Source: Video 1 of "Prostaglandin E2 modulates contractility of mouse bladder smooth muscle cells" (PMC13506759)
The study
The authors cut acute slices of detrusor (bladder wall muscle) from adult female NMRI mice, with connective tissue and urothelium removed, and image calcium in individual smooth muscle cells before and during perfusion with prostaglandin E2 (PGE2, 50 µM), carbachol (a cholinergic drug, 0.1 to 50 µM), or both.

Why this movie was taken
It has no caption and the text does not cite it, so which drug protocol it shows, and when any drug was added, is not known. It is probably one of the raw confocal recordings used to follow calcium and to inspect the tissue by eye. Single panel, greyscale. The signal is presumably Calbryte 520 AM, a loaded dye that is brighter when calcium rises; it is not calibrated. Slices were kept at 37 °C and imaged at 512 × 512 pixels, 1.90 Hz; the movie may be subsampled, and about half its frames are duplicates. The printed clock runs from 0 to about 926 s. A scale bar in µm is printed at lower right, partly covered by the clock.

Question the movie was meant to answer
Over the recording, do the calcium signal and the position or shape of the tissue change, and if so when and where?

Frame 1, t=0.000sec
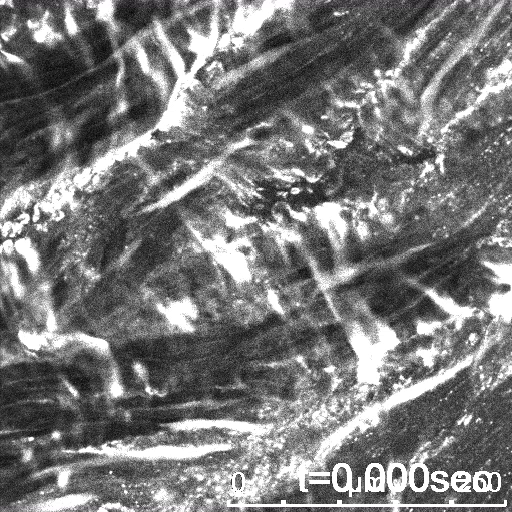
This slice holds interwoven bundles of detrusor smooth muscle, the muscle that relaxes as the bladder fills and shortens together to empty it. Each myocyte is a long spindle. From other work, acetylcholine (mimicked by carbachol) acts mainly through M3 receptors, and calcium entering through L-type channels or released from the sarcoplasmic reticulum activates myosin through calmodulin and myosin light-chain kinase. PGE2, made by urothelium and other bladder cells, acts through EP receptors and can raise tone or spontaneous activity. The experiment asks whether these signals raise calcium in single cells and whether the tissue then contracts, though which drug is used here, and when, is unknown.

At the start, the bundles run in several directions, so shortening could pull the slice unevenly. Most of the muscle is dim and finely striped along its length, while a few slender cells parallel to it are very bright, probably myocytes with high calcium or heavy dye loading. The granular, bright bundle borders and irregular patches may be interstitial cells, connective tissue or cells damaged by cutting. Because the dye is uncalibrated and the brightest areas are saturated, one frame cannot separate calcium from loading, nor show whether the muscle is relaxed or already has tone.

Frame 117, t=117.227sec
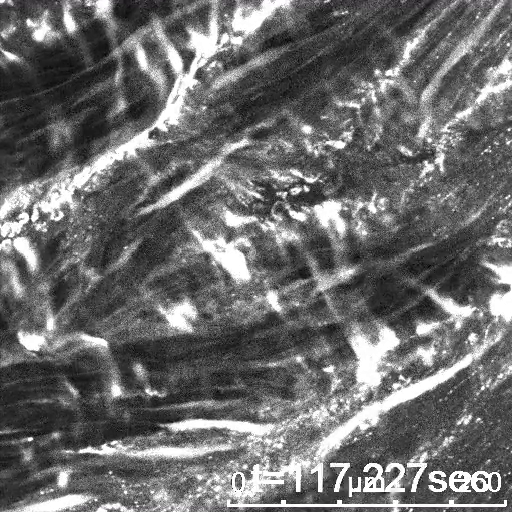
Single myocytes fire brief calcium flashes while the muscle as a whole stays still. At least ten times in these two minutes, a stretch of one dim myocyte about 50 to 140 µm long brightens by roughly 20 to 40% and dims again within about 2 to 4 s. Most flashes occur alone, in different bundles; at 44 s three neighbouring stretches light together. Their speed, and their outlines matching single cells, fit spontaneous action potentials opening L-type channels better than dye loading. Comparable mouse slices contain many spontaneously active myocytes whose spikes are not synchronized (PMC7021722). No bundle moves with a flash, as expected if one or a few cells cannot shorten the slice against their neighbours.

A slower change is separate. The bright bundle border thins to a strand, and a fibre crossing the central bundle fades while part of the myocyte it crosses becomes clearer. General dimming fits bleaching or dye loss, but cells gaining detail beside cells losing it suggest a slight depth shift, perhaps settling. The very bright spindles are saturated and cannot report calcium.

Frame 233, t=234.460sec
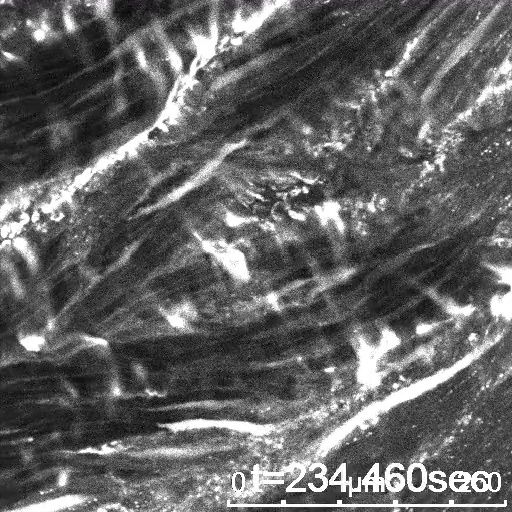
The myocytes keep flashing one by one, and some now fire repeatedly. About a dozen brief flashes occur, each filling a stretch of roughly 50 to 130 µm. In the dim bundle just beside the upper border, nearly the same stretch fires at about 121, 154, 188 and 232 s, every 33 to 44 s; neighbouring cells fire on their own schedules, one twice within 18 s. This looks like spontaneous pacing within single myocytes or small coupled groups, with too little spread to recruit the muscle. Accordingly, there is no coordinated calcium rise, and the bundles stay in place to within a fraction of a micrometre.

The slow change continues in the same direction. The thin fibres crossing the central bundle fade further and the forked bright patch beside it narrows, while fine lengthwise strands of the myocytes become easier to follow. A layer running across the bundle is probably leaving the optical plane as the bundle's own cells come into it. Bleaching adds a general dimming, but cannot explain the cells that gain detail. The two saturated spindles along the lower bundle border stay steady.

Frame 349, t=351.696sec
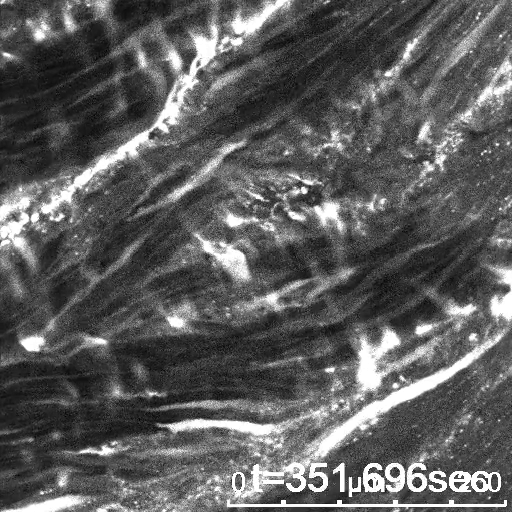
The muscle is at its own baseline: single myocytes still flash, nothing moves, and no drug label is shown. The same stretch beside the upper border fires at about 279, 291 and 323 s, its neighbour fires at 335 s, and a few cells in other bundles fire once or twice. No group brightens together. This spontaneous firing shows that at least some myocytes are alive, excitable and able to report calcium through the dye, so the absence of a tissue-wide rise is meaningful. Clear flashes are somewhat fewer than in the first four minutes; lower excitability could explain this, but bleaching and depth shift also make weak flashes harder to detect.

The slow change continues without a step. The forked patch and the bright patches in the central bundle shrink or dim a little, and the crossing fibres fade, while a slender strand beside the fork, parallel to the bright spindle, becomes more continuous. Bleaching or dye loss adds to the dimming but would not sharpen that strand, so a small depth shift still fits best. Bundle positions stay constant to a fraction of a micrometre, which argues against slowly rising tone.

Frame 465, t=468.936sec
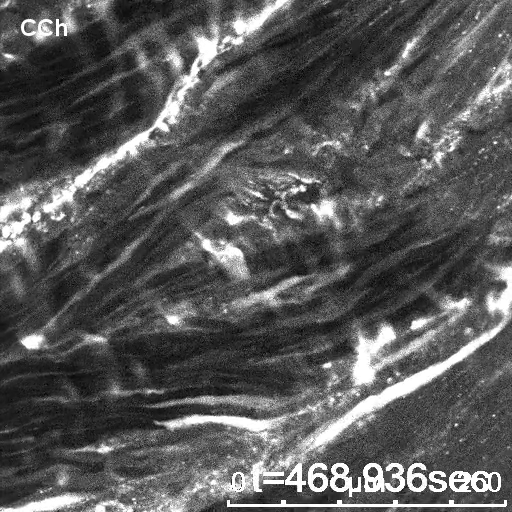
The muscle begins to contract, very probably in response to carbachol. The "CCh" label appears at about 424 s, so the flashing, motionless state before it was baseline; the dose is not shown. Nothing shifts for nearly 30 s, then movement starts at about 453 s. By 469 s the forked patch and the bright spindles along the lower bundle border have moved about 4 to 6 µm toward the central bundle, and the shorter spindle bows slightly more. The upper border moves only about 1 µm, so the tissue is deforming rather than simply drifting. The delay probably covers drug arrival and diffusion, then M3 signalling and myosin activation. In comparable slices 25 µM carbachol took a median of 92 s, often 36 to 152 s, to cause visible contraction (PMC7021722).

Single myocytes flash a few more times up to the moment the label appears, then no clear flash is seen. No calcium rise precedes the movement in the visible cells: between the label and the first motion the dim myocytes keep fading slowly. The cells that start the pull may therefore lie outside this plane. A perfusion disturbance could also tug the tissue, so contraction remains provisional.

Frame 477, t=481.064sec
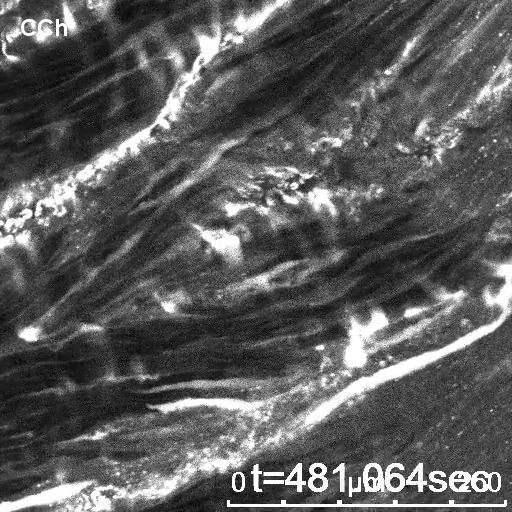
The muscle is now very probably contracting, which strengthens the earlier provisional reading. Movement builds steadily over these 12 s, slower at first and without reversing. The forked patch and the spindles at the lower edge travel roughly 15 µm toward the central bundle, the bright patch inside that bundle moves less, and the upper border hardly moves. This graded displacement squeezes the tissue between them, and the wavy strands at its centre crowd together, as slack connective tissue might. A sudden perfusion tug would explain this gradual build-up less well, though a slow one remains possible.

The visible myocytes move largely across their own long axes, so much of the pull probably comes from bundles at other angles, or outside this plane. The dim myocytes still show no shared brightening. Carbachol-driven calcium may have risen out of view or been missed, and calcium sensitization through Rho kinase, known in detrusor, could also sustain force. Brightening along the granular lower border may reflect compaction or a depth shift.

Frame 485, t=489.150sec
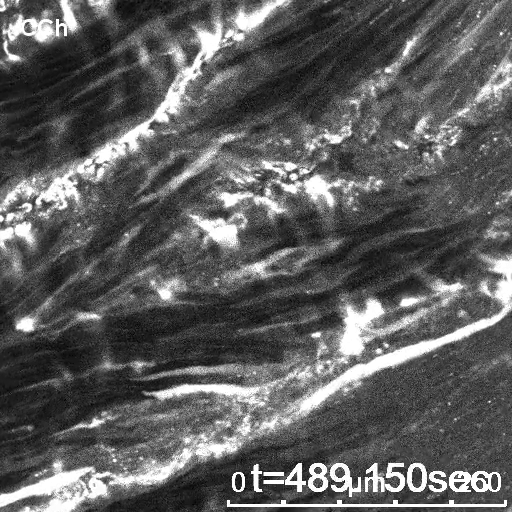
The contraction is now pulling on more of the slice. The shorter spindle and the forked patch along the lower bundle border travel roughly another 11 to 13 µm, slightly faster in the first 4 s than in the next. The bright patch in the central bundle, which lagged before, now moves almost as far, and the upper border begins to follow by about 5 µm. The granular tissue beside the far end of that border moves much less, so the slice is still deforming unevenly rather than simply drifting. Slack in the connective tissue has probably been taken up, letting force reach layers that were spared earlier.

The spindles keep nearly the same length and are carried sideways, which fits pulling by bundles at other angles or outside this plane. One myocyte in the bundle beside the upper border flashes at about 487 s, along a stretch that also fired before carbachol. It is a lone, brief event like the baseline ones, so it does not explain the pull. The dim myocytes show no shared calcium rise, and local gains in brightness gather where tissue crowds together, fitting compaction or a depth shift.

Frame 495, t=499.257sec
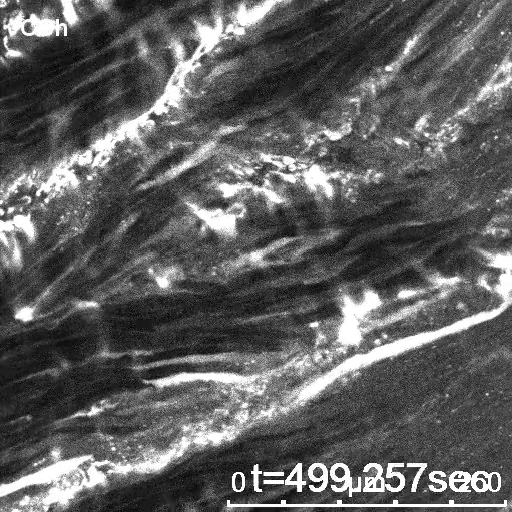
The contraction continues, but more slowly. The shorter spindle moves another 11 µm or so in the same direction over these 10 s, about 1 µm per second, compared with about 1.6 before. It neither stops nor recoils, so this is not yet a plateau.

The lower border and the central bundle now travel together, with nearly constant spacing, and the broad granular part of the upper border follows almost as far. That supports slack having been taken up: force now passes between layers instead of mainly crowding them together. The granular tissue near the border's far end moves only about 2 µm, and the dim bundle beside it about 1 µm, so the slice still deforms around a region that is probably held or tethered. The shorter spindle keeps its length and bow, so it is still being carried by other bundles.

The dim myocytes show no shared calcium rise. Carbachol-driven force, perhaps sustained by slow cross-bridge cycling and calcium sensitization, could persist after calcium has fallen, but the contracting cells may simply lie out of view.

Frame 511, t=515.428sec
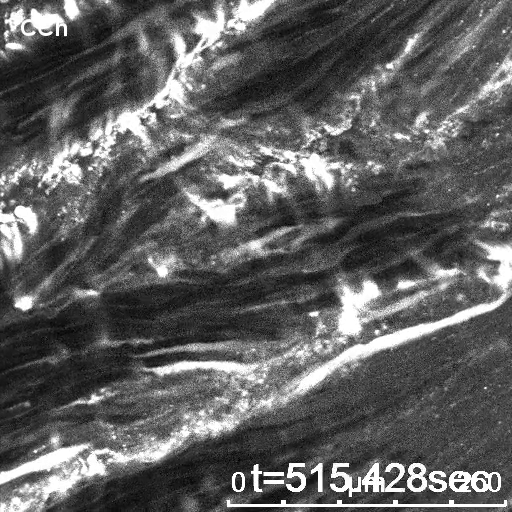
The contraction is still progressing but slowing. The shorter spindle moves roughly another 10 µm the same way over these 16 s, about 0.6 µm per second compared with about 1 µm per second before, and there is no recoil. The muscle is probably nearing a balance between cross-bridge force and the resistance of stretched or tethered tissue, though it has not reached a plateau.

The spindle, the forked patch and the central bright patch move almost equally, so these layers are still coupled, while the granular tissue near the border's far end moves only a few micrometres. The upper border looks more broken, and short strands crossing it become prominent. The pull is probably rotating or lifting this border through the optical plane, so its local brightening is weak evidence for calcium.

The spindle keeps its length, and the dim myocytes still show no shared brightening. The force generators therefore remain unidentified, and probably include cells at other angles or depths.

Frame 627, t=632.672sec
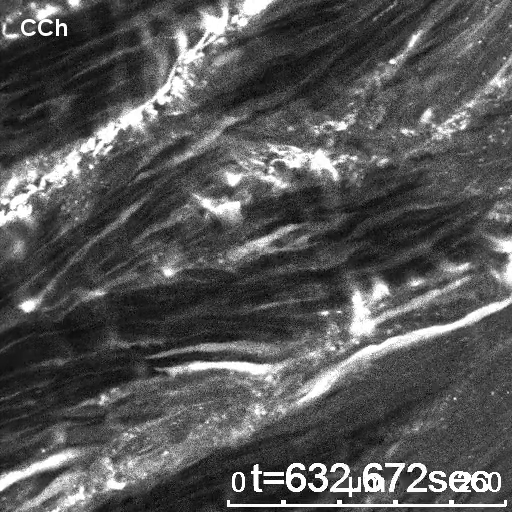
The contraction has reached its peak and given back a little, but the muscle keeps most of its displacement. The shorter spindle and forked patch move about another 7 µm in the same direction, hold a broad peak at roughly 535 to 570 s, then slip back by a similar distance. That is a small part of the roughly 55 to 60 µm travelled since carbachol took hold, so the tissue probably holds tone while force slowly fades or tethered layers creep. The upper border and the granular tissue near its far end peak later, at about 575 to 590 s, as expected if pull reaches them slowly through stretchy tissue. The carbachol label stays on, so washout is not evident; receptor desensitization or falling calcium could weaken the pull.

The lower layers do not retrace their path: they also drift 10 to 12 µm along the spindle's axis. The upper border becomes a narrow, continuous strand and the granular lower border dims, so depth is still changing.

One slender myocyte between the upper border and the central bundle flashes along about 125 µm at 556 s. Myocytes thus still fire singly under carbachol, without a shared rise, so the calcium that holds this force remains unresolved.

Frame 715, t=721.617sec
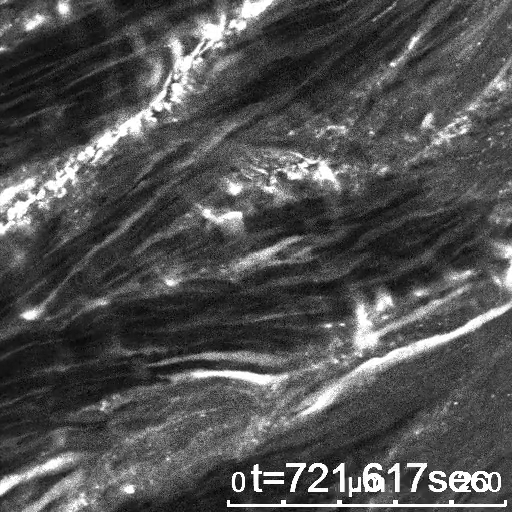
The muscle is now slowly relaxing, though it keeps most of its displacement. The forked patch and shorter spindle slide roughly another 8 to 11 µm away from the central bundle's contracted position, at about 0.1 µm per second, far slower than they were pulled in. The central bright patch returns about 9 µm and the upper border 5 to 8 µm, so all layers recoil together, with the largest return where the pull was strong. The long lower spindle loses its slight waviness, as a cell passively crumpled along its axis might when its surroundings lengthen.

The CCh label disappears at about 720 s, presumably marking the end of application. Because nearly all the recoil so far came before this, washout cannot have started it; receptor desensitization, falling calcium or myosin light-chain dephosphorylation could lower force while carbachol remains.

The far end of the shorter spindle fades and the forked patch narrows, but both are moving, so a depth shift explains this as well as falling calcium. The dim myocytes show no shared change.

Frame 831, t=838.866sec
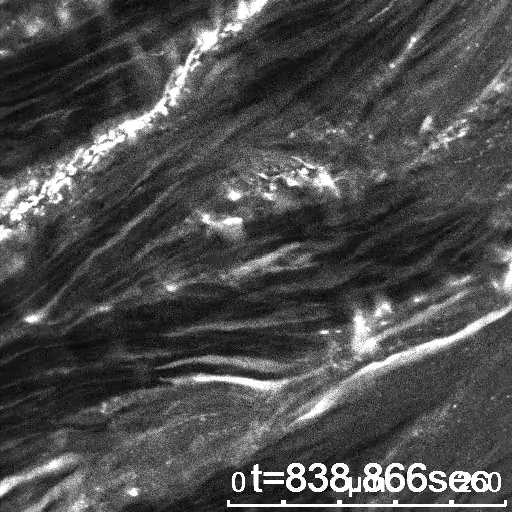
The muscle keeps relaxing after the carbachol label has gone, but more slowly. The shorter spindle, the forked patch and the bright patches of the central bundle slide roughly another 4 to 5 µm back, at about 0.04 µm per second, less than half the previous pace and without a step. Washout therefore brings no abrupt release. Carbachol may diffuse out slowly, attached cross-bridges may detach slowly, and connective tissue may recoil viscously. About 60 to 70% of the peak displacement of these layers remains, through residual tone or lasting rearrangement of the slice. The dim bundle near the far end of the upper border, which was displaced only about 7 µm, hardly returns at all.

In that same bundle one myocyte flashes along about 100 µm at 774 and again at 806 s, brightening by roughly 30% for about 2 s. A stretch there also fired at the start of the recording, so spontaneous single-cell firing is visible again as the drug washes out. It moves nothing.

A slender myocyte above the shorter spindle becomes more continuous, while a curved structure beside the upper border fades. Both changes are gradual, which fits a depth shift better than calcium signalling. The dim myocytes show no shared calcium change.

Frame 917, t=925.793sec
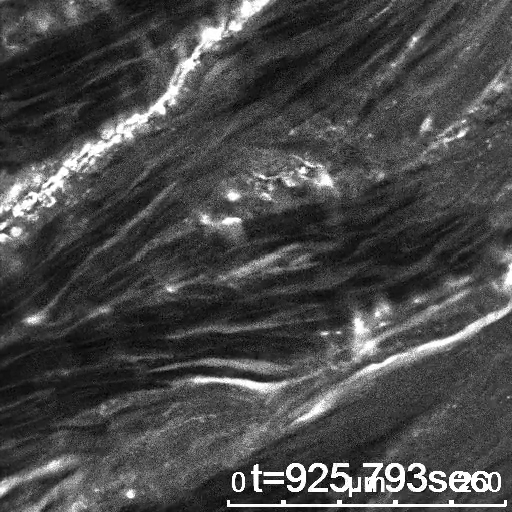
The muscle has almost stopped moving and settles into a residual displaced state. Over these 87 s the lower spindles, the forked patch and the central bundle shift only about 1.5 µm or less, under 0.02 µm per second, with no renewed contraction. About 55 to 65% of the peak displacement remains in these layers. Slowly detaching cross-bridges, lingering carbachol or slice layers that rearranged irreversibly could each explain this, and this movie cannot separate them.

The myocyte that flashed earlier in the bundle near the far end of the upper border fires again at about 847 s, and probably once more, faintly, at 887 s, so the interval between its flashes is roughly 30 to 40 s, similar to the rhythm of the repeatedly firing cell before carbachol. Spontaneous excitability has therefore survived exposure in at least this cell.

The bright upper border narrows and its granules change pattern, while the bright patch at the edge of the central bundle thins to a small bar. These gradual, local changes, without a wave or shared timing, fit slow movement through the optical plane better than calcium signalling. The dim myocytes end without any shared brightening: the mechanical response after carbachol is clear, but the calcium rise that presumably drove it is not seen in this plane.

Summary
Detrusor myocytes are spindles grouped in bundles at different angles. In other work, carbachol acts mainly through M3 receptors to raise calcium, driving myosin to pull and deform the wall.

From 0 to about 424 s the muscle was motionless, but single myocytes fired brief spontaneous calcium flashes: stretches of roughly 50 to 140 µm, brightening by 20 to 40% for about 2 to 4 s, mostly one cell at a time; one stretch fired every 33 to 44 s. Gradual loss and gain of cell detail fits bleaching plus settling through the optical plane. The CCh label appeared at about 424 s and tissue began to move at about 453 s. Lower layers moved first, crowding toward the central bundle; by 489 s the centre moved too and the upper border began to follow. Movement slowed after about 490 s and peaked broadly near 535–570 s, about 60 µm from the pre-drug position at the shorter lower spindle; the upper border peaked later and moved about 25 to 35 µm. Recoil began with the label still on, continued after it vanished (about 720 s) and nearly stopped by 926 s, with about 55–65% of the peak displacement left in the lower and central layers. Only two clear flashes were seen while the label was on after movement began (487 and 556 s); one myocyte fired repeatedly after it went (from 774 s). No shared calcium rise appeared.

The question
For position and shape, yes. The slice deforms from about 453 s, most strongly between 477 and 499 s, peaks near 550 s and partly returns by 926 s. Unequal movement of lower layers, central bundle and upper border shows deformation rather than simple drift. The timing strongly suggests carbachol contraction. In the study's other movie, another slice shifts only by about 2 to 3 µm after a PGE2 label, so changing the bath need not move tissue this far; with one slice and no vehicle control, a perfusion effect is not fully excluded.

For calcium, yes in single cells, no for the tissue. Brief flashes occur in individual myocytes before the drug, rarely during it and again after it. No sustained or synchronous rise is seen in the 30 s before movement begins. During movement, local brightening follows crowding and depth change, so small or steady rises cannot be excluded; saturation, bleaching and uncalibrated dye add to this.

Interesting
1. Myocytes flash spontaneously before carbachol, yet the visible cells do not fire more once it is applied. In comparable slices carbachol usually gives a calcium rise with faster oscillations (PMC7021722). Here the responding cells may lie out of plane, or sustained depolarization may silence spikes. The flashes are sure; their apparent scarcity under carbachol is less so, because cells shift in depth and detection misses some. Test: volumetric imaging with a second, calcium-insensitive dye, plus an L-type blocker.

2. Recoil starts while carbachol is apparently still present. M3 desensitization, falling calcium or light-chain dephosphorylation could weaken force; tethers could also creep. The timing is sure, the cause is not. Test: record force and ratiometric calcium during sustained carbachol, with phospho-myosin measured at several times.

3. More than half the displacement persists about 200 s after the label vanishes. This could be residual tone or rearranged connective tissue. The offset is sure within this plane; the cause is open. Test: wash longer, then add atropine, and calcium-free solution or a Rho-kinase inhibitor; displacement that survives all of these would favour rearrangement.

